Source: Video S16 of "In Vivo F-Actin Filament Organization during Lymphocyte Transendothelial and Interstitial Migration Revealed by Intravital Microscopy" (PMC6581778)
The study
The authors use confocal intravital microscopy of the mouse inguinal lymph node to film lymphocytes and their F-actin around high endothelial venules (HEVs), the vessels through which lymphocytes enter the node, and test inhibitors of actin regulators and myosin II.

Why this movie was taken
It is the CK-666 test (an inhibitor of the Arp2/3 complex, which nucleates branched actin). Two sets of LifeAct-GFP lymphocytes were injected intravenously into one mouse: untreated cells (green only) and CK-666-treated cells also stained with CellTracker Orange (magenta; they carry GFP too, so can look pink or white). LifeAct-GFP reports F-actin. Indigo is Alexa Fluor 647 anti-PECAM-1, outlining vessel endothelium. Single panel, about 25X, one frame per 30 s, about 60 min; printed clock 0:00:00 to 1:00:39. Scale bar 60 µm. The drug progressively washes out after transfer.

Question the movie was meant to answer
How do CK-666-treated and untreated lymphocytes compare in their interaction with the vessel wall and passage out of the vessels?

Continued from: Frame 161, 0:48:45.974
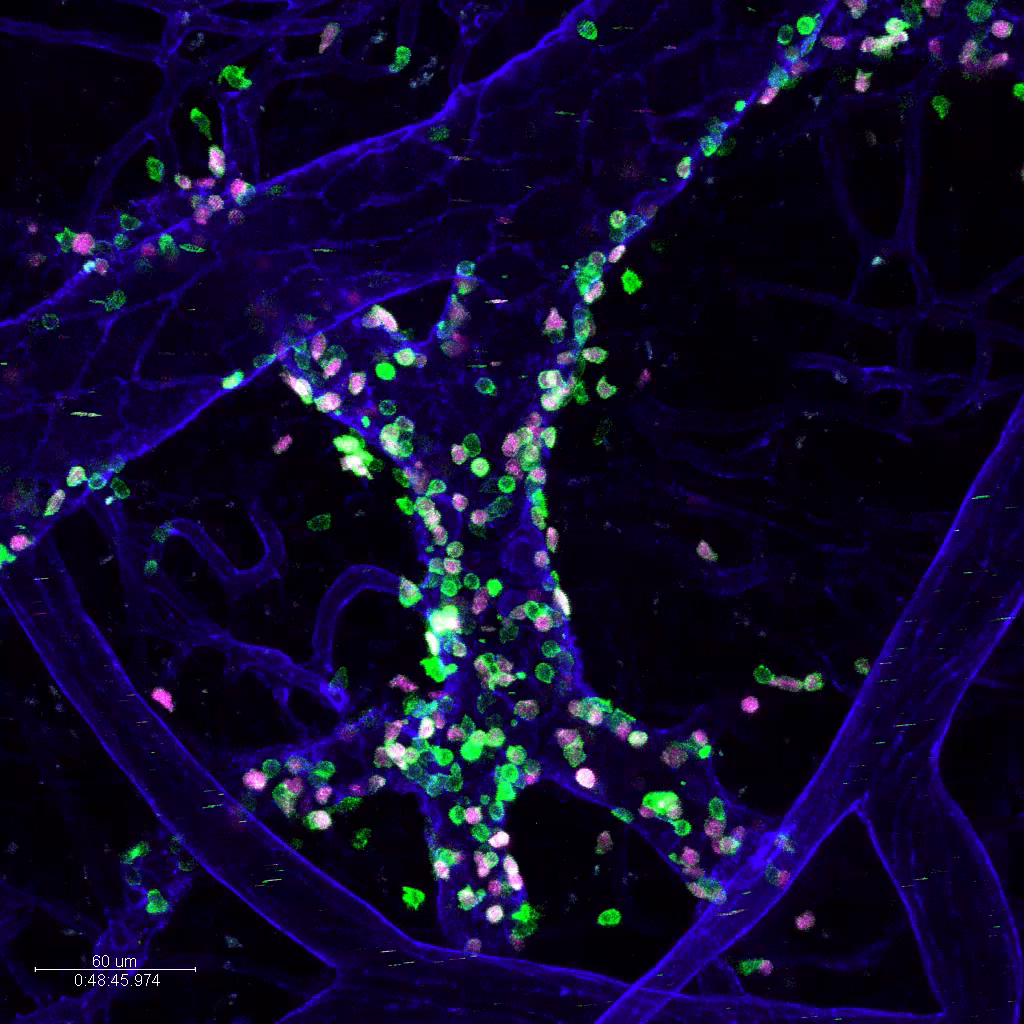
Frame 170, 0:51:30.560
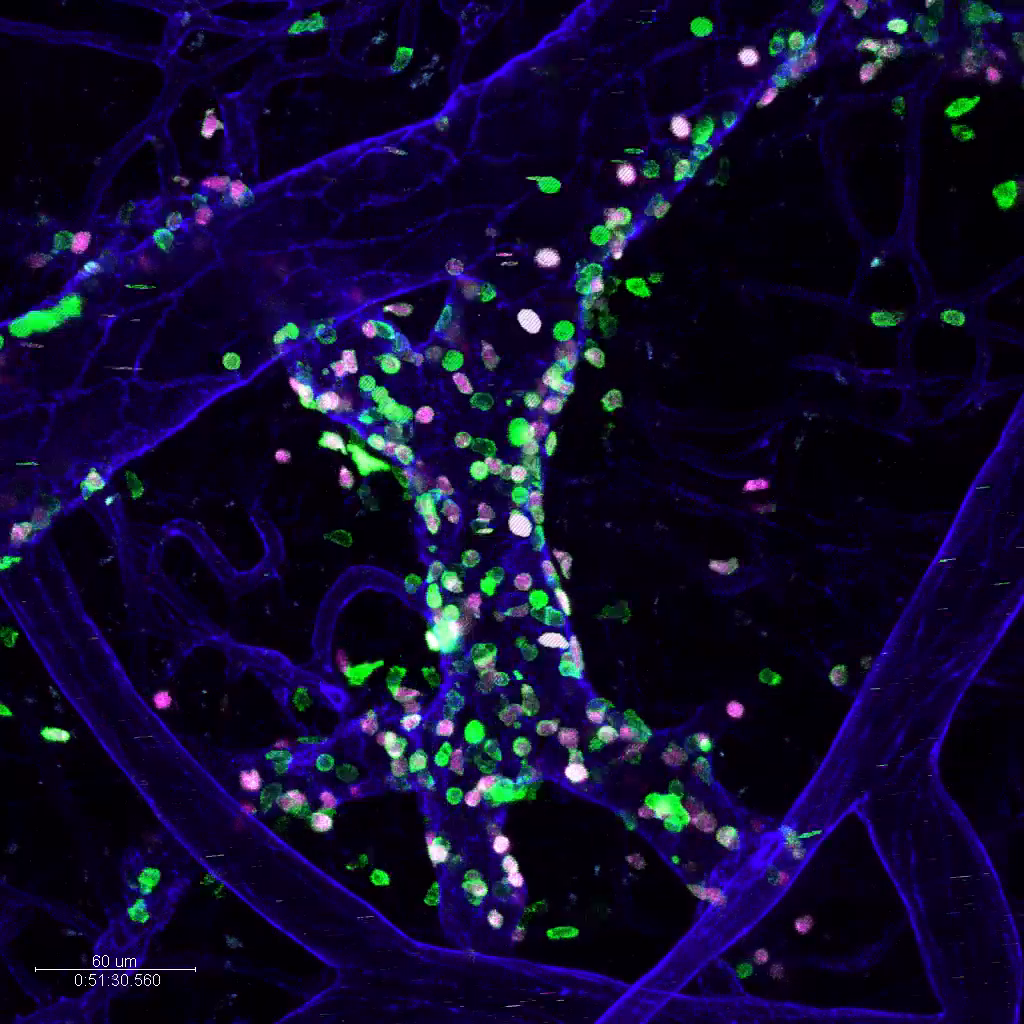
An untreated lymphocyte now gives another clear exit. The spiky cell that had crawled to the trunk wall is clear of it within about a minute, then keeps moving outward, roughly 28 µm in all at 10 µm/min. This fits crossing followed by interstitial crawling, though the projection cannot show the passage itself. A CK-666-treated cell just ahead covers about 24 µm in the same direction at a similar pace, suggesting a shared exit site and little motility deficit in that cell.

At the opposite wall, an untreated cell emerges beside the stalled, elongated treated cell and moves about 10 µm away in the last minute. If it crossed there, the wall is permissive, so the arrest probably lies in the treated cell itself. Another treated cell nearby slides about 10 µm along and slightly beyond the wall.

In the last frame, bright treated profiles 25–75 µm apart trace a path up the trunk and along the wide vessel, probably one or a few cells released into flow. Overlapping untreated rows suggest slower rolling.

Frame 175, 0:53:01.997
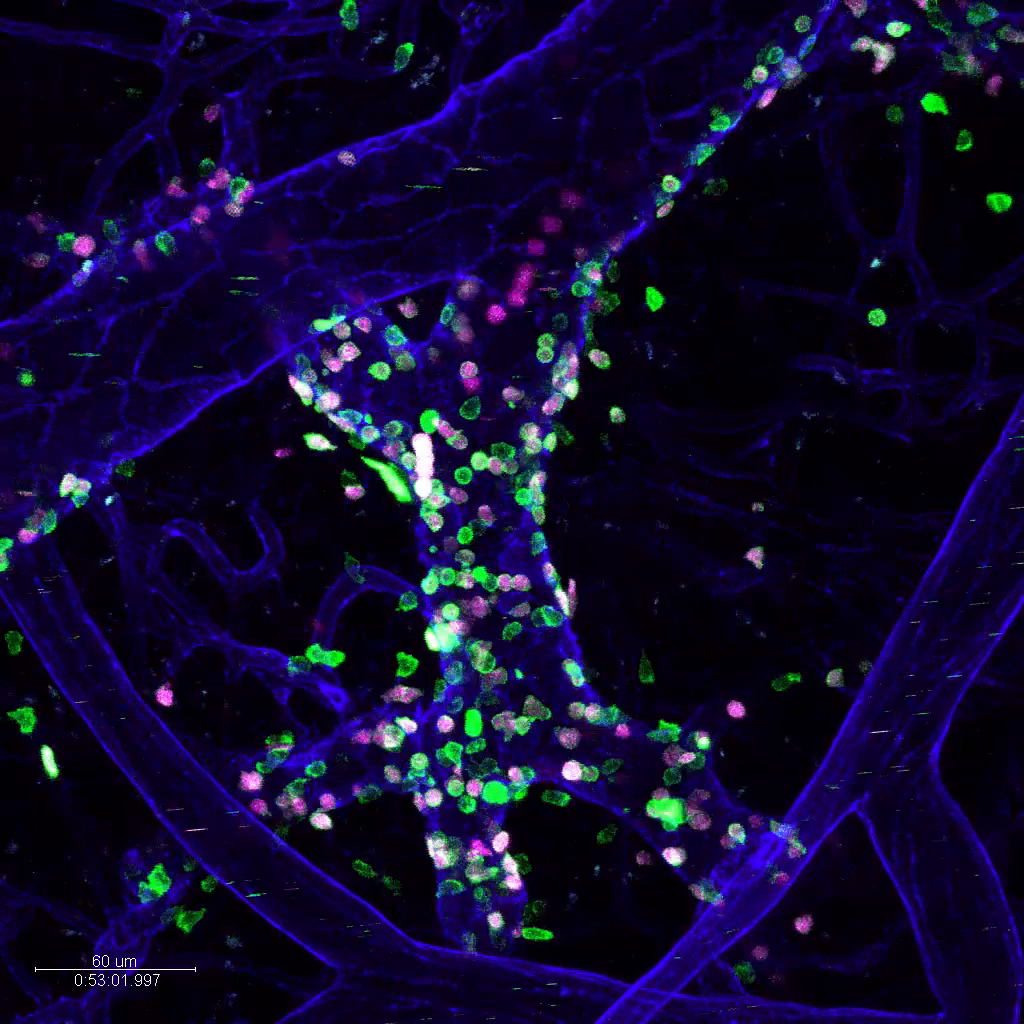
Untreated lymphocytes keep migrating in the tissue, while CK-666-treated cells range from mobile to stalled. Probably the same untreated cell that emerged beside the elongated, arrested treated cell moves another 23 µm or so outward, about 15 µm/min, fast for interstitial crawling but steady.

Among treated cells, a large one with very bright GFP outside the wedge stretches along the wall and shifts about 12 µm toward the trunk, so migration after exit isn't always outward. In other nodes, newly crossed lymphocytes crawl along the HEV in a channel between endothelium and reticular cells [PMC9715433], which would look like this. One treated cell farther out advances about 12 µm. Another slides a similar distance along the outer trunk wall, mostly in the first minute, then stops alongside the arrested cell. Its position suggests it has crossed, though overlap in the projection could mislead.

Inside the trunk, a bright overlapping treated row beside the bright cluster on the trunk wall is replaced by one about 60 µm nearer the wide vessel, probably one cell rolling at about 2 µm/s. Another treated row curves out of the trunk mouth, consistent with release, while the lower branch gathers more cells, so capture continues.

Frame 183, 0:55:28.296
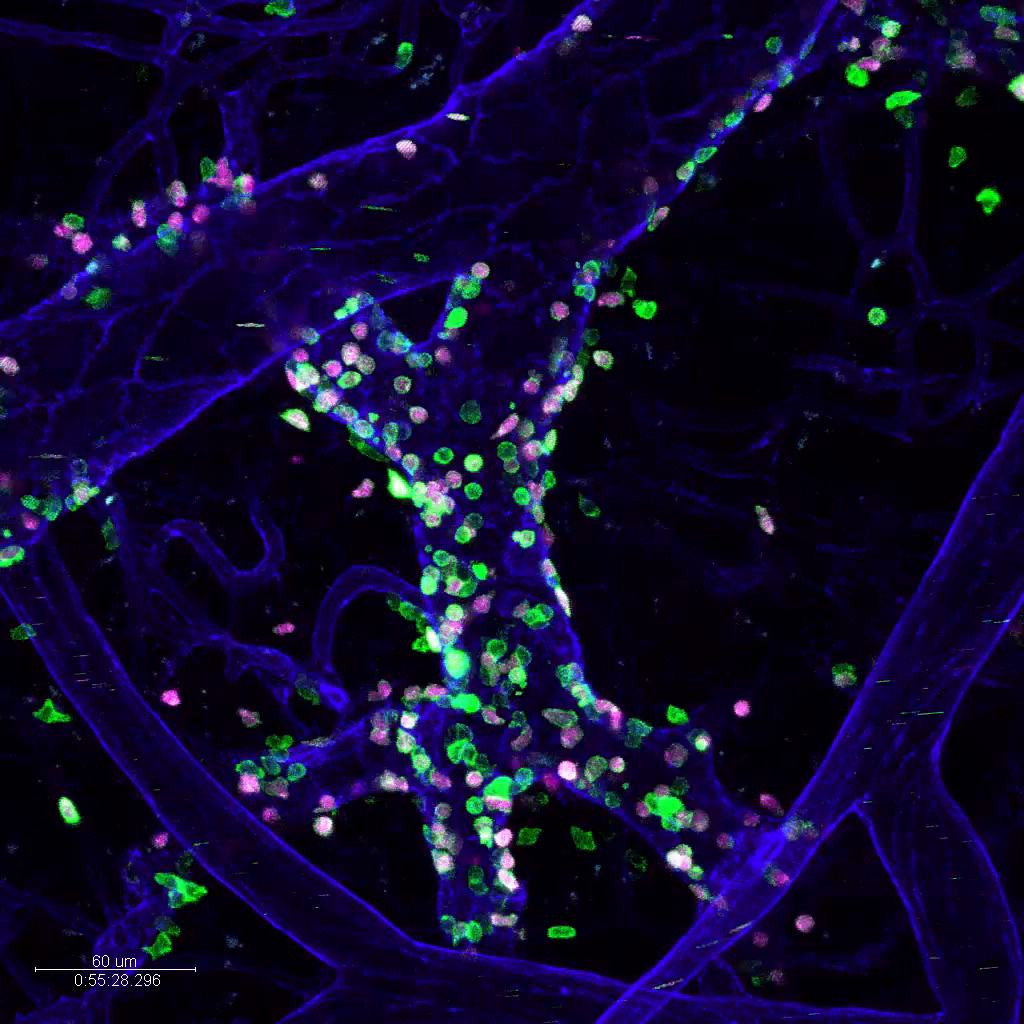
Untreated lymphocytes keep moving both away from and toward the HEV. One appears just outside the trunk wall above the arrested treated cell, then travels roughly 20 µm along it in about two minutes, consistent with crawling after a crossing that is not resolved. Another covers about 20 µm back toward the opposite trunk wall, near the curved small vessel, so it could be in tissue or in that vessel.

Among CK-666-treated cells, the large one beside the wedge shortens against the wall, as expected of rear retraction. One far out in the tissue stays nearly still, then elongates and moves about 14 µm, while others hardly move. The elongated wall cell remains arrested, but its treated neighbour is no longer distinguishable within 18 s, so my inference that it had crossed is now doubtful.

Inside the trunk, a body with very bright GFP that also carries CellTracker slides about 12 µm away from the cluster on the trunk wall, so at least one long-held treated cell can still crawl. The bright treated row also vanishes within 18 s, as expected of rolling, and treated profiles later appear briefly along the wide vessel's wall, suggesting continued release.

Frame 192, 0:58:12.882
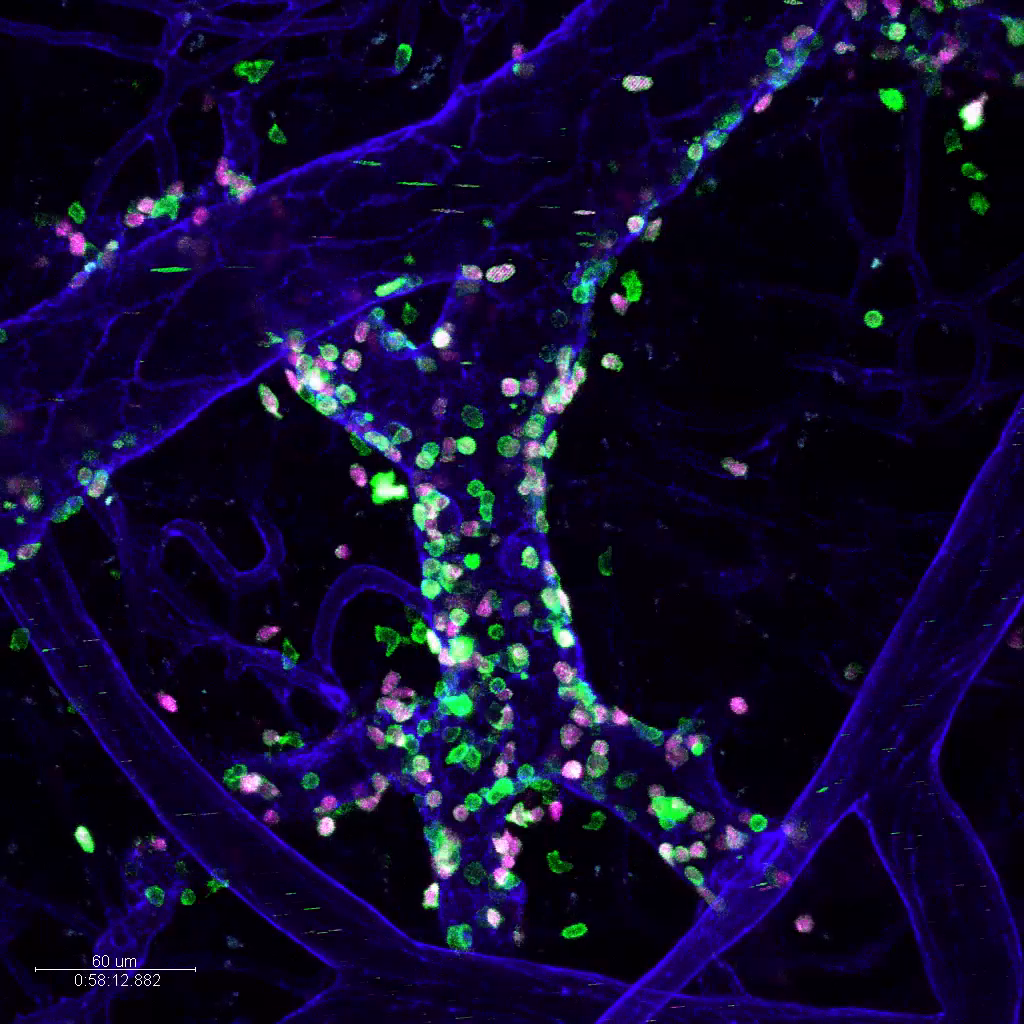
CK-666-treated lymphocytes still differ widely from one another, and another now looks likely to be leaving the HEV. In the crotch between two lower branches, a dim treated cell at the wall lengthens and shifts about 9 µm, ending just outside in the tissue. At roughly 3 µm/min, this fits slow crossing, although the projection cannot show the passage. Far from the trunk, another treated cell pauses for about a minute, then covers some 20 µm at 11–12 µm/min, a normal-looking pace that suggests washout, incomplete block or Arp2/3-independent motility. The elongated wall cell stays arrested, and a bright cell settles beside it.

Untreated cells also keep migrating. One travels about 21 µm alongside the trunk at 8 µm/min, and two spiky ones crawl in the same crotch, well clear of its walls. Near the curved small vessel, a spiky cell separates from its neighbour and moves about 9 µm outward, lying clear of that vessel's wall, so it is more likely in tissue. Another projects beyond the opposite trunk wall for nearly two minutes, then is no longer distinguishable, so its exit is unproven.

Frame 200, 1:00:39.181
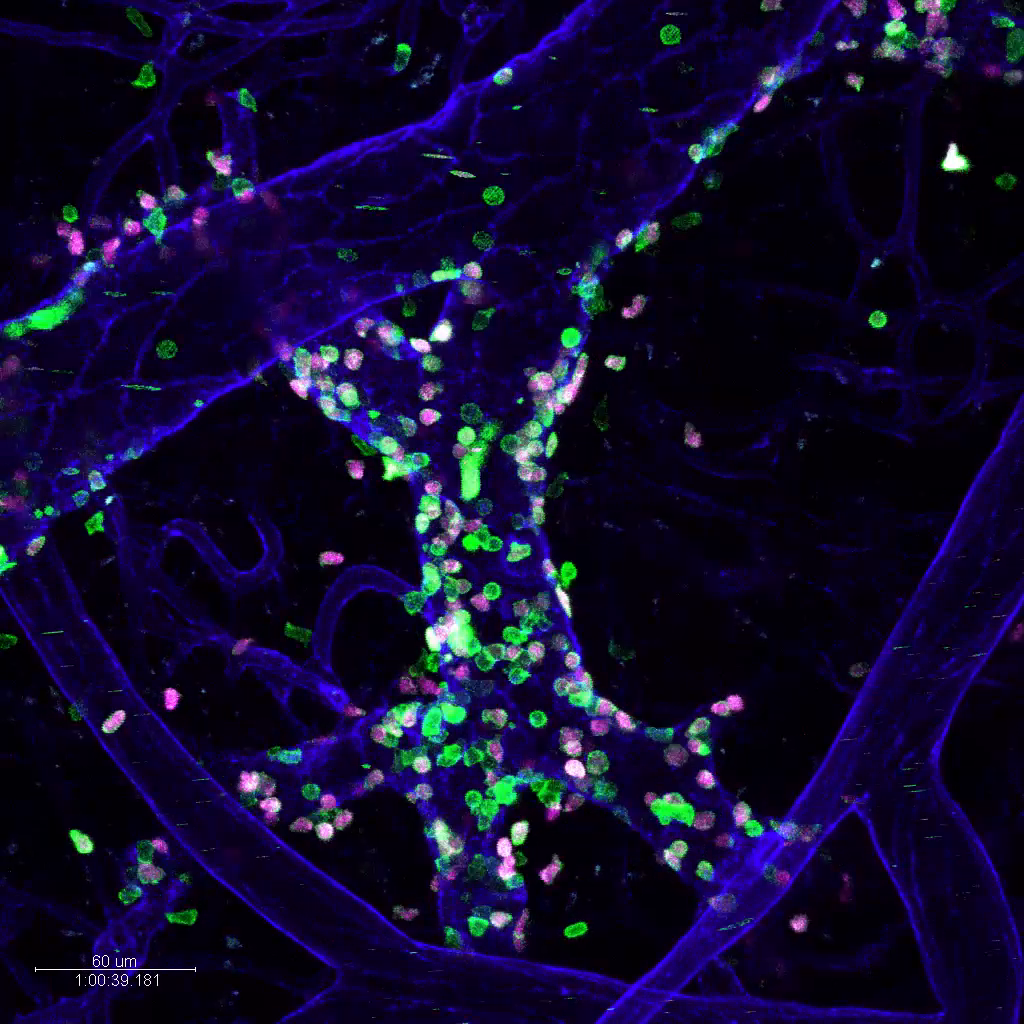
Both populations remain motile outside the HEV an hour in, and capture continues inside it. One CK-666-treated cell far from the trunk travels steadily back toward it, about 19 µm at 8 µm/min. A very bright treated cell near the wide vessel stretches and moves a similar distance, so some treated cells crawl about as well as untreated ones. Yet the elongated wall cell remains stalled, while the bright neighbour near it is gone within about a minute, so it had not settled durably.

Beside that stalled cell, an untreated lymphocyte appears just outside the wall and stays there for about a minute, suggesting another crossing. The spiky untreated cell turns back to the HEV wall. Bright overlapping untreated rows in the trunk and along the wide vessel's wall appear only at the end, consistent with rolling.

Overall, treated cells roll, arrest, cross and migrate in tissue. Around the trunk, about 13 treated and 12 untreated cells now lie outside, against very few treated and about 4 untreated at the start. Since the HEV holds roughly 1.6 treated cells for every untreated one, treated cells may leave somewhat less readily, fitting partial inhibition or washout, but one vessel can't establish exit rates.

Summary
The HEV acts as a selective gate between blood and lymph node: its endothelium slows passing lymphocytes, some arrest and crawl, and some cross into the tissue. At 0:00 both populations already lined the wall. Capture exceeded loss until about 20 min, lifting the cells held from roughly 60 to 85, after which the number rose only slightly. Repeated bead rows suggested rolling and release into the wide vessel throughout.

The first traceable exit was an untreated cell at the side branch (5:47–9:27, about 9 µm/min). Two CK-666-treated cells followed the same route by 13:43, and an untreated cell left the wide vessel's far wall at about 17–18 min. At 24–26 min treated cells came through the trunk wall at two places. From about 46 min some treated cells travelled steadily at 10–13 µm/min, and untreated cells reached about 15 µm/min. At 1:00:39 both kinds were scattered through the tissue, yet the HEV stayed crowded because capture continued.

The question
The movie answers this partly. Treated cells reach the wall, roll, arrest, deform, leave the vessel and migrate, so none of these steps seems to need full Arp2/3 activity. The first treated exits came only minutes after the first untreated one, so the movie does not show a clear delay.

Any deficit is modest. Around the trunk, treated cells outside rose from about 1 to 13 and untreated from about 4 to 12–15, while the HEV held roughly 1.6 treated cells for each untreated one, so treated cells were proportionally fewer outside. Inside the vessel, two-minute displacements were alike in the first half hour (about 3.4 and 3.1 µm) and slightly lower for treated cells later (3.0 against 3.7 µm). Outside, in the second half, they were 4.6 against 6.3 µm, a difference that could be chance.

This fits partial inhibition followed by washout. In other work, Arp3-depleted cytotoxic T cells migrated more slowly yet still reached lymph nodes [PMC7028084]. However, the drug is identified only from file order, input ratios are unknown, the projection hides the crossing itself, and this is one vessel, so I can't state exit rates.

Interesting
First, both populations seem to share exit sites at the side branch and the wide vessel's far wall (from about 6 and 17 min). In other nodes, lymphocytes cross HEVs at hot spots, and T and B cells share those through the reticular-cell sheath [PMC9715433]. Confidence is moderate, since small side vessels remain possible. Depth-resolved imaging with sheath labelling, plus mapping of exits against chance, would test it.

Second, one elongated treated cell stayed at the trunk wall for nearly the whole hour while untreated cells emerged beside it (about 51 and 60 min). It may be trapped partway through the wall, or simply damaged. A spiky untreated cell also held its place in the trunk for over half an hour, so stalling isn't specific to treatment. A viability dye and 3D imaging, with vehicle-treated controls carrying the same CellTracker, would help.

Third, some cells of both kinds outside the HEV turned back to its wall (44–46, 55 and 60 min) or crawled along its outside. They may be in the perivascular channel, where lymphocytes are known to crawl for tens of minutes before entering the tissue [PMC9715433], or just wander. Confidence is moderate that they turned, low on why. Labelling the reticular sheath and tracking many cells against a random-walk model would distinguish these.

